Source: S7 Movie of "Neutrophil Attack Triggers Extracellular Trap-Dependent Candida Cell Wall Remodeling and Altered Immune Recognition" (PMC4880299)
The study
The authors put hyphae of the fungus Candida albicans together with mouse neutrophils, in dishes and in infected mice, and examine the fungal cell wall and how it is recognised by immune receptors.

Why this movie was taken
It is the killed-fungus counterpart of movies made with live fungus. Strain SC5314-GFP was inactivated with UV, its biotinylated surface was labelled with streptavidin-Alexa 647 (used to follow cell wall protein), and it was then incubated with neutrophils purified from mouse bone marrow. The view is a single panel, an overlay of DIC (grey) and the far red streptavidin channel, re-coloured green; the green is therefore not the strain's GFP. The neutrophils are not stated to carry a fluorescent label. Frames are 1 min apart (16 frames in the file), binned 2x2; imaging-dish time-lapses were filmed at 37°C. No clock or scale bar is visible in the frames supplied. It is one representative of 27 time-lapses.

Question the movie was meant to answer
What, if anything, happens to the surface label on a UV-inactivated hypha in the presence of neutrophils, where and when?

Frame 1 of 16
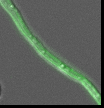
The system is a UV-inactivated *Candida albicans* hypha waiting for attack by mouse neutrophils. A hyphal wall has an inner skeleton of chitin and β-glucan beneath an outer coat of mannosylated proteins. From other work, this coat hides much of the β-glucan from receptors such as Dectin-1, so its integrity affects what immune cells can recognise. Neutrophils crawl to hyphae too long to engulf easily, spread on them, and release oxidants, proteases and sometimes extracellular traps.

Streptavidin bound to biotinylated surface protein follows that outer coat. A dead hypha cannot grow or mount an active stress response, so changes in the label here should reflect what neutrophils do to a passive wall: stripping, clustering or displacement. Live fungus could add its own remodelling.

At this point the coat appears continuous along the whole visible hypha, with no gap or discrete patch of lost label. Signal is stronger along the flanks in places, as expected where a tubular wall is seen edge-on. The refractile granules inside are probably residual vacuolar or lipid contents. No neutrophil touches the visible segment; a rounded object barely entering the field beside it may be one. This is therefore a pre-contact baseline for this stretch.

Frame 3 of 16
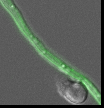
A neutrophil has reached the dead hypha, and its margin now lies against the wall at the hyphal bend. It was absent a minute earlier, so it arrived within about one minute. The rounded object glimpsed in frame 1 had already left view in frame 2, so whether this is the same cell is unknown.

The cell is polarised, with a rounded, granular body beside the hypha and a thin, ruffled edge on one side, a sign of active actin remodelling and crawling. It has not yet spread along the hypha or wrapped it. In other work, human neutrophils respond to *Candida* hyphae through the integrin CR3 (Mac-1), while mouse phagocytes rely more on Dectin-1 to take up unopsonised yeast, and Dectin-1 binding can switch CR3 on in both species (PMC5027203). Either or both could act in these mouse cells; the movie does not show which.

Streptavidin-labelled wall protein remains continuous beside the cell, with no clear gap or new cluster, and the neutrophil has no obvious label inside it. Arrival alone therefore has not visibly disturbed the coat, which gives a starting point for any later change at this site.

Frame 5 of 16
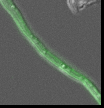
The neutrophil has left the dead hypha without spreading on it: its margin lay against the bend at frame 3 and was gone a minute later, so with its absence at frame 2 the encounter lasted under two minutes. That suggests a brief probing contact in which the integrin adhesions needed to hold the cell never matured, or simply a crawling cell passing close by.

At frame 4 an elongated, ruffled neutrophil is on the opposite side of the hypha, and at frame 5 a neutrophil is leaving the field there, still clear of the wall. It could be the same cell having crossed the hypha, since neutrophils elsewhere crawl 10 µm or more per minute, but one-minute sampling cannot exclude a second cell.

At the vacated bend the streptavidin-labelled coat is continuous, with no gap or cluster, and neither neutrophil view shows obvious label. Brief contact therefore did not detectably strip or rearrange the coat; whether sustained contact would is still untested here.

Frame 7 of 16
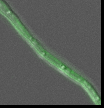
The dead hypha is being bent passively, while its labelled protein coat remains intact. The neutrophil leaving at frame 5 is gone by frame 6, and no other has entered, so this stretch is free of visible contact. The movement starts between frames 5 and 6, when only the bend and the wall below it are displaced. Between frames 6 and 7 that part swings back the other way and beyond its starting place, while the upper part also shifts and straightens and the segment between them moves much less. Such uneven, reversing movement means flexing, not just stage drift. A UV-killed hypha has no motility or growth to drive it, so the force probably comes from neutrophils pulling on it out of view, though fluid movement could do the same.

Streptavidin-labelled wall protein stays continuous through the flexing and at the earlier contact site, four minutes after that encounter, with no delayed gap or cluster. The label has dimmed by about a quarter since the first frame, but evenly along the hypha, touched or not. That fits gradual bleaching of the dye, not an attack on the wall, and sets the background against which any local loss must be judged. Sustained contact remains untested in this stretch.

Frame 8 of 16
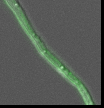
The dead hypha is being swung passively, with its labelled coat intact. Over this minute the visible stretch turns by roughly 7-8°: the upper part and the lower bend move in opposite directions, while the segment between them stays almost in place as a pivot. The internal granules turn together and keep nearly the same spacing, so the hypha is mostly rotating as a stiff rod, with only slight extra bending in its upper part. Stage drift would not rotate it. A killed hypha keeps its cross-linked chitin-glucan wall, which probably transmits a push or pull from elsewhere along its length. Neutrophils out of view are a likely source, though fluid flow remains possible.

No neutrophil touches this stretch, and streptavidin-labelled wall protein remains continuous, including at the bend contacted in frame 3. A small brighter spot on the lower segment was already faintly present, so it is not convincing clustering. Displacing the hypha therefore does not detectably disrupt the coat, but sustained local attack remains untested.

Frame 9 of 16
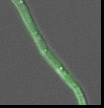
The dead hypha is still being swung passively, and its protein coat turns with it. The visible stretch rotates by another 5-6° about nearly the same middle segment. The internal granules keep almost the same spacing and the segments above and below the pivot turn by similar amounts, so this is close to rigid rotation, with less flexing than before. Repeated displacement over successive minutes suggests a continuing force from outside the field, probably neutrophils pulling elsewhere on the hypha, although flow is still possible.

The small spot of stronger streptavidin signal on the lower segment persists and keeps its place relative to the neighbouring granule. It is therefore a feature fixed to the hypha rather than protein sliding along the wall, as expected if labelled mannoproteins are covalently anchored to glucan, as known from other work. No neutrophil is in view, and the coat shows no gap or new cluster, so sustained contact remains untested here.

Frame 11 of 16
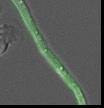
A neutrophil is crawling up to the dead hypha beside its upper half but has not reached it. It was absent at frame 10, so it entered within the last minute. A thin, ruffled sheet, probably an actin-driven lamellipodium, extends toward the hypha from a thicker, rounded body. This shape suggests movement toward the wall, though one frame cannot give its direction. A gap of at least about one hyphal width remains, and whether this is an earlier visitor returning is unknown.

The swinging has stopped: from frame 9 to 11 the hypha and its granules barely move. The force was therefore transient rather than continuing as I suggested at frame 9; either the pull or flow ceased, or the hypha lodged against something.

Streptavidin-labelled wall protein remains continuous, the fixed bright spot persists, and the neutrophil carries no obvious label. This is a fresh pre-contact baseline, in case this cell attaches for longer than the first.

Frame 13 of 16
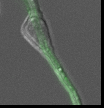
The neutrophil has attached to the dead hypha and spread along it within two minutes, beginning the sustained contact this stretch had lacked, and the labelled protein coat beneath it is already fading. At frame 12 its rounded, granular body presses against the upper half, with a small protrusion beside the wall. By frame 13 it has become a spindle with margins on both sides of the hypha, tapering along it. This suggests integrin-supported, actin-driven wrapping of a target too long to engulf easily, although the cell could be lying over or under the hypha rather than encircling it.

The hypha starts shifting at contact and swings more strongly as the cell spreads, so this neutrophil is probably exerting force, though an unseen cell could contribute.

First touch at frame 12 leaves streptavidin-labelled protein continuous, with no gathering at the contact edge. One minute later, the signal along the middle of the embraced stretch has dropped by more than half relative to the free lower wall. The wall just beyond the cell is blurred by tilt yet keeps most of its total signal, so defocus does not explain the drop. Local loss of label has therefore probably begun, although light blocked by the overlying cell is not yet excluded. The free lower segment remains continuously labelled.

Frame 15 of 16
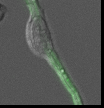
The neutrophil has held on for two more minutes, and labelled surface protein is being lost locally where it embraces the dead hypha. Relative to the free lower wall, signal in the middle of the contact stretch falls to about 15% of its pre-contact level at frame 14 and about 6% at frame 15, leaving a thin, fading remnant. The coat just beyond both cell margins stays labelled. The dye has been bleaching slowly and evenly all along, by only a few per cent per minute, so bleaching cannot produce this steep, confined drop, and the upper hypha is sharper than at frame 13, so defocus cannot either.

The cell has filled out from a spindle into a plump, granular body, with a brief bulge on its far side at frame 14, suggesting active cortical remodelling. Sealed against the wall, it could be concentrating proteases that cut mannoproteins, or oxidants that destroy the dye and leave the protein in place. Simple shading by the cell is less likely: in a companion movie of live hyphae, GFP inside a hypha stays visible beneath a wrapping neutrophil while streptavidin signal at the surface disappears.

No bright clusters or obvious labelled vesicles appear, and the lower bright spot persists. Another cell, probably a neutrophil and perhaps the one glimpsed at the field's edge in frame 12, is back in view but clear of the hypha.

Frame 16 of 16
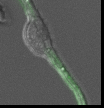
The neutrophil keeps its hold, and the labelled protein coat beneath its body is now effectively gone: streptavidin signal there is down to about 1% of its pre-contact level relative to the free wall. Signal that still ran a short way under the cell's lower end at frame 15 has shrunk further, while wall beyond the cell stays labelled at both ends, so the change is confined to the contact zone. The free lower wall has lost about half its signal since frame 1 through slow, even bleaching, far short of the loss under the cell. Signal still rises gradually beneath the cell's thin lower taper, so the attack is probably strongest under the thick body, where contact has also lasted longest.

The cell never uncovers this segment, so this film alone cannot exclude shading. In a companion movie of live hyphae carrying the GFP-tagged wall protein Hwp1, however, a stretch that a neutrophil left again stayed dim, which supports lasting loss. Neither movie separates removal of protein from destruction of its fluorescent tag.

The hypha swings again about its lower segment as the cell body bulges sideways, probably reflecting neutrophil traction on a passive rod. The lower bright spot moves with the wall, and no new clusters form. The loss needs no living fungal response, and this film shows no sign of wall protein being rearranged into patches. The second cell remains clear of the hypha.

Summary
A *Candida* hypha carries an outer coat of mannoproteins, here reported by streptavidin, over β-glucan and chitin. UV-killed hyphae cannot grow or respond, so changes should come from neutrophils or passive physical effects. Counting frame 1 as 0 min, the coat was continuous at the start. One neutrophil touched the lower bend at 2 min and left by 3 min without visibly altering the label. Between 4 and 8 min the hypha bent and swung with no neutrophil in contact with the visible stretch, probably pulled from outside the field or moved by flow, and the coat stayed intact. A neutrophil approached at 10 min, pressed against the upper half at 11 min and spread along it by 12 min, probably using integrin adhesion and actin. Signal under the middle of the cell, relative to the free wall, fell to about 45% of its earlier level at 12 min, 15% at 13 min, 6% at 14 min and 1% at 15 min, as the cell filled into a plump body. Wall beyond the cell stayed labelled, although the dye faded slowly and evenly along the whole hypha, by about half over the film. The neutrophil never let go.

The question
Yes: the surface label disappeared, locally and within about four minutes, along the segment held by the attached neutrophil. First touch (frame 12) changed nothing; more than half the signal was gone a minute later, and almost all by frame 16. Slow bleaching across the field is far too small and too even to explain this, and defocus does not account for it either. Brief contact (frame 3) and passive swinging (frames 6–9) produced no local loss. No lasting bright clusters or redistribution into patches appeared. Because the fungus was dead, its active response is not required. A companion movie of a live hypha shows the same confined loss of streptavidin, there within about a minute of wrapping; one example of each cannot establish a difference in speed. Shading by the cell is unlikely, because GFP inside that live hypha stayed visible under the neutrophil. Whether protein was removed or the dye destroyed is unresolved, and with one sustained contact lasting about four minutes, later rearrangement cannot be excluded.

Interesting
1. Loss was deepest under the thick cell body and graded off beneath its thin lower taper (frame 16). Oxidants or proteases may be concentrated under the body, or contact there may simply have lasted longer. The pattern is clear, the cause uncertain. Inhibitors of NADPH oxidase or proteases, with confocal sections of the contact, would separate these.

2. No streptavidin signal appeared inside the neutrophil as the wall dimmed. This could favour dye destruction or release over uptake of intact fragments, although dispersed or quenched label would be missed. Another companion movie shows GFP-tagged Hwp1 fading under neutrophils on live hyphae and staying dim where the wall was uncovered again, so the effect is not peculiar to the streptavidin dye, but GFP can also be damaged. An oxidation-resistant tag, plus measurement of label released into the medium, would test it.

3. The first neutrophil left within two minutes, whereas the later one spread and stayed. Contact site, receptor engagement or cell state may decide commitment. The difference is clear, but only two encounters were seen. Tracking many contacts with CR3 or Dectin-1 blocked would test this.

